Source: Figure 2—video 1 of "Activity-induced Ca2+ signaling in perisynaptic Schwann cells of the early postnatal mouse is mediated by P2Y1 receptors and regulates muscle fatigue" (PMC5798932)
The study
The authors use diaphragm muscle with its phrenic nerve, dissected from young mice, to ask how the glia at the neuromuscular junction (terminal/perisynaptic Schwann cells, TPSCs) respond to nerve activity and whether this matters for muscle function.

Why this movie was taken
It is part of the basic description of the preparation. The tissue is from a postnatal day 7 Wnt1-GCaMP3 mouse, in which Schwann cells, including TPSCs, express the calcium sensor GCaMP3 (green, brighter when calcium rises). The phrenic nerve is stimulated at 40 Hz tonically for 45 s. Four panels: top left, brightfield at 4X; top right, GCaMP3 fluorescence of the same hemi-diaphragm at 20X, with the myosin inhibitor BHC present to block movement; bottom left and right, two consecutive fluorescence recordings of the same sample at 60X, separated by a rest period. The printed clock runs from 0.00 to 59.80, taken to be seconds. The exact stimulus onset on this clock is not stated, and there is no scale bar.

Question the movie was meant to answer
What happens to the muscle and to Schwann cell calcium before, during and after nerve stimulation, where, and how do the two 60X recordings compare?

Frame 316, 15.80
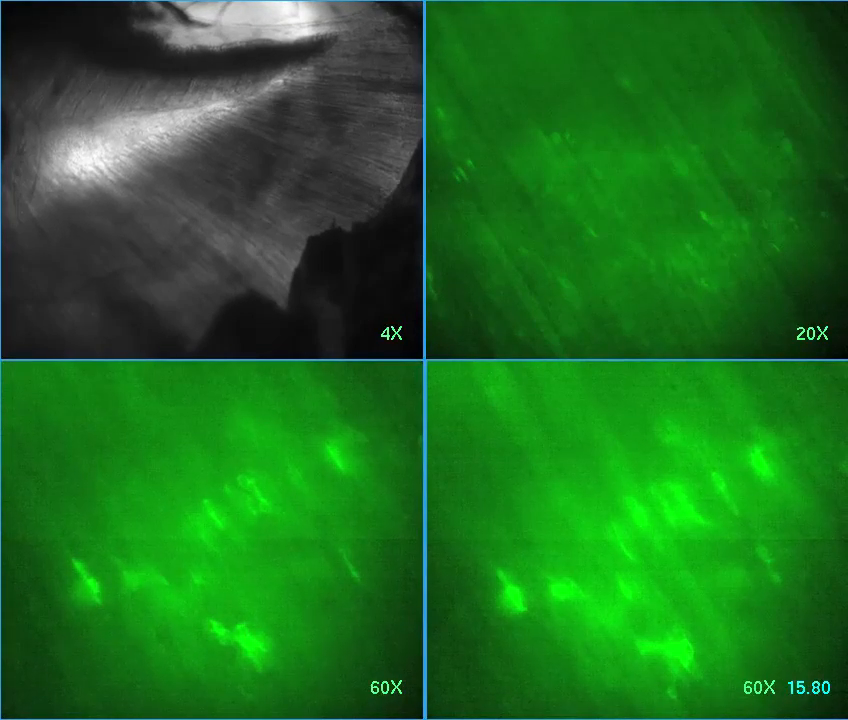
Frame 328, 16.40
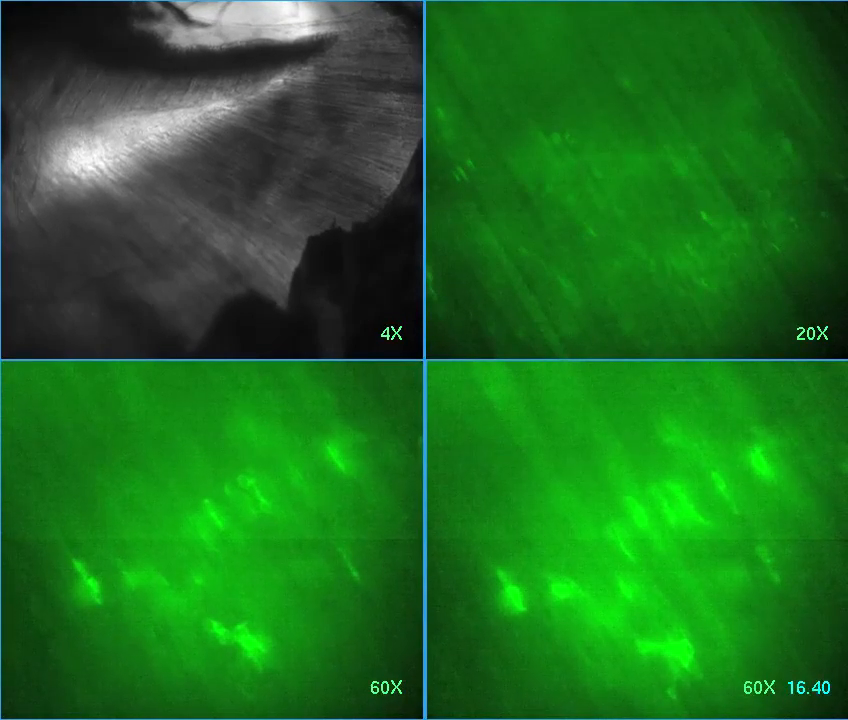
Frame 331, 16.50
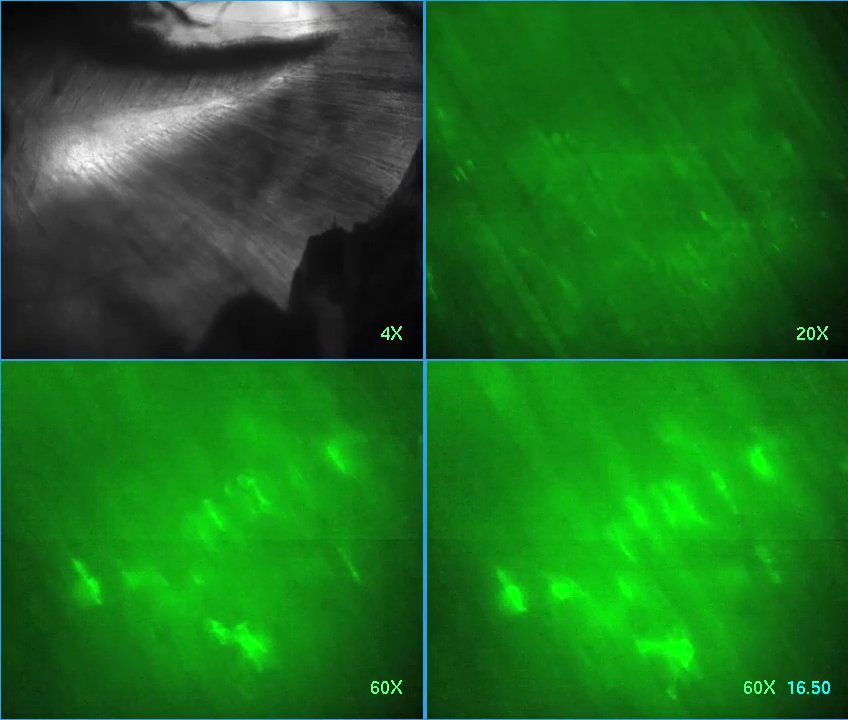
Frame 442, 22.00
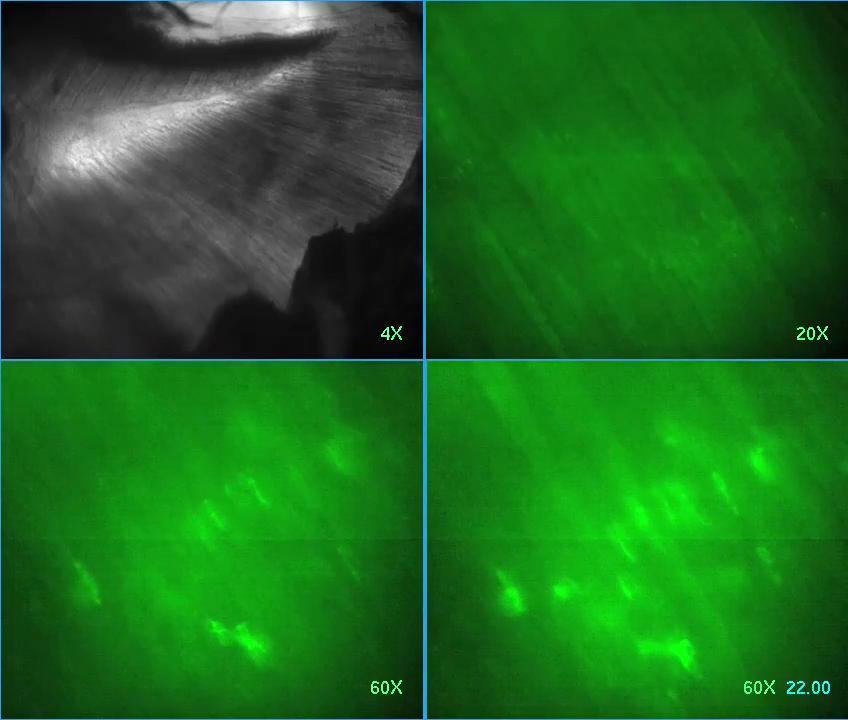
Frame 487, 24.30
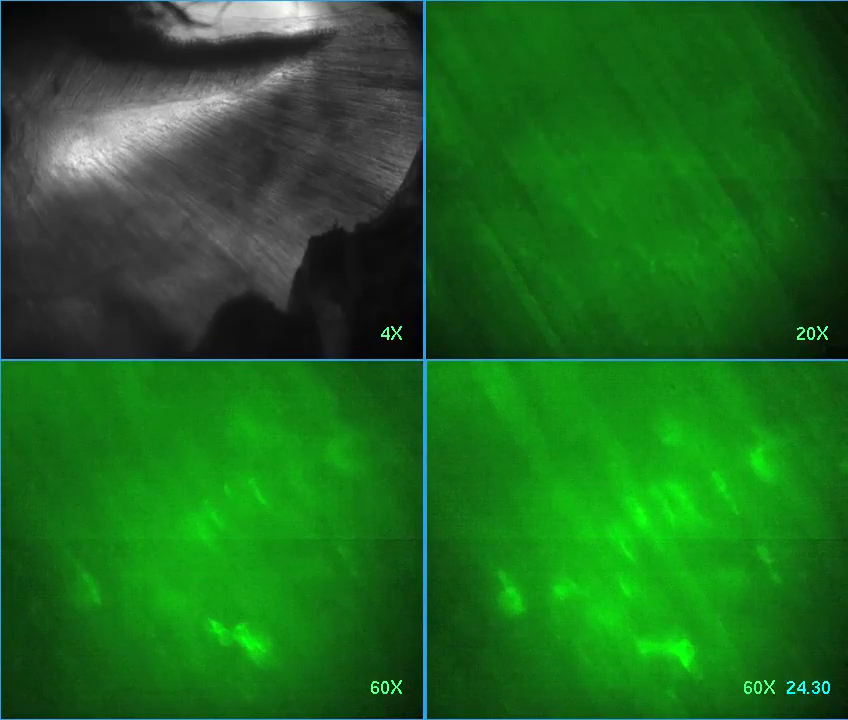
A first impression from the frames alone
A second train gives a longer glial calcium response in most cells, but not in the lower cluster. Seen: in the first recording the left-central cell is nearly gone by 22.00, and the left, central and bright upper cells are strongly reduced by about 24. In the second the same cells stay bright to about 24 and fade between 24 and 32. The lower cluster declines at a similar pace in both. Because cells differ within one field, a uniform gain or illumination change is a weak explanation for the timing. Established: receptor desensitisation or incomplete store refilling would usually make a second response weaker or shorter. Inference: the first train may leave a cell-specific memory, such as more transmitter or ATP release, slower pumping, fuller stores or sensitised IP3 signalling. Saturation in the second recording may hide early decline, but the later decay falls below the saturated range.

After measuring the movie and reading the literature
Glial calcium fades later in one recording
In one pair of recordings of the same muscle glia, all eight band cells measured lose their calcium signal a few seconds later in the right-hand recording while a lower cluster does not clearly do so, but which recording came first is not stated, so a lasting effect of the first stimulation is not shown.

Nerve stimulation raises calcium in the glia covering neuromuscular junctions. Two 60X recordings of one field were said to show that a second train gives a longer response in most cells but not in a lower cluster.

First, what could not be tested. The claim needs the order of the recordings, unclipped values and repeat pairs. The caption says only "two consecutive", raw values were not available, and none of three other movies repeats the same train on one field.

What is seen: 8 of 8 band boxes fall to half later on the right, by 3.8-6.7 s (left-central 18.4 against 24.4 s). At a fixed level 7 of 8 are clearly later and central1 is not; 2 of 2 lower-cluster boxes are not later. The cluster is not a clean control: its part B is 2.3 s later at half-decay, and part A fades earlier on the right. Three band boxes reverse at some levels. Onsets agree within about half a second and drift is below one pixel.

The size is uncertain. In 6 of 8 band boxes at least half the right-hand pixels are clipped at peak. In never-clipped pixels, which mix neighbouring light, the median delay is 2.3 s. Scaling and clipping the left recording can reach the right-hand half-decay in 5 of 8 boxes, but only by clipping more pixels than the movie does; near the observed clipping it reproduces a small part. A thin process unclipped in both slows from 21.7 to 28.4 s. A real difference of a few seconds is therefore likely, though altered focus, which adds light from other cells, remains possible.

The cause is untested. Ordinary variation is my first choice, since half-decay spreads by 4.22 s across cells, but that is not spread between repeats. Order evidence conflicts. Layout suggests left first. The lower published second peak, use of the right-hand field in Figure 2B, and background brightness continuing downward from right to left suggest right first. A fading test failed on its control in 3 of 3 rows. If right came first, the result is shortening on repetition.

Nearest known result is the source paper itself: second peaks are lower. Astrocytes can respond more or less on repetition. Left as new is only a comparison of decay in the same cells, in one pair; no such report was found.

Verdict: difference partly confirmed; memory of the first train not supported.

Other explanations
1. R is the first train, so the response shortens on repetition (about 25%). For: the paper reports a lower peak in the second bout (17.3 v 13.3 dB, n = 5); Figure 2B shows R's field; R background falls 148.7 to 125.6 and L starts at 121.7; R has a 7.9% initial fall, L 1.6%. Against: left-to-right layout suggests L first; the initial-fall test failed on a control, since in Figure 3 video the presumably later muscarine recordings fall more than the mutant trains in 3 of 3 rows (3.9 v 1.9, 3.6 v 1.8, 2.3 v 0.1%). Peaks cannot be ranked because both are clipped.
2. L first, and the first train prolongs the second response (about 15%). For: layout; unclipped right line slows. Against: order unproven, one pair; the only published repeat measure is a lower peak.
3. Clipping, gain and focus alone (about 15%). For: R baseline is 15% higher; the 9 s response has half the fine detail (0.26 v 0.53, a check, partly from clipping); extra out-of-focus structures are in view; gains up to 3 reach R's half-decay in 5 of 8 band boxes; gain alone fits better in central1 and lower A. Against: those gains clip more pixels than R does, and left-central, mid-low and right line are not reached even at gain 3 (22.3, 23.8, 22.8 s). Light added from other depths was not testable, and late fine-detail measures differ by cell rather than uniformly.
4. Wrong time base in R, or other (about 3%). Onsets agree within about 0.5 s and lower B needs no stretch (1.01). Figure 2C runs to about 48 s where the clock runs to 60 s, so absolute times may be off by 20%.
5. Drift: rejected, under 1 px.

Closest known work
PMC5798932 (source, opened): nearest. Same cells and repeated trains; reports a lower second peak, cell-to-cell spread of decay, and longer decay for phasic than tonic trains. Left over: decay time of the same cells compared between two trains.
PMC5758790 (opened, passages): cortical astrocytes respond more to a second somatostatin-interneuron activation 5 min later and less to a second parvalbumin one. Same: glial response changes with repetition. Differs: brain, other receptors, event measures rather than decay.
PMC4444818 (opened, passages): hippocampal astrocyte calcium shows short-term plasticity during and after a train. Differs: no repeat of the same train, no slowed decay.
PMC10224840 (opened, passages): review; terminal Schwann cell transients grow in size and duration with neostigmine. Differs: drug, not history.
Darabid et al. 2013, cited by the source for a similar second-bout reduction, was not found by the search and not read.

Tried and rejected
My first reading, that clipping and gain explain most of the delay, was weakened on checking: at clipped fractions like those seen in R the simulation reproduces only a small part.
Initial fading as a clue to order: failed on control pairs.
The main-movie panel lines of a check (main20X, L60, R60) were sliced on the wrong axis and are discarded; a check replaces them.
Time-base mismatch and drift: rejected.
Blur alone hardly changes half-decay.
Video 2 as a repeat test: train lengths differ, so not usable.

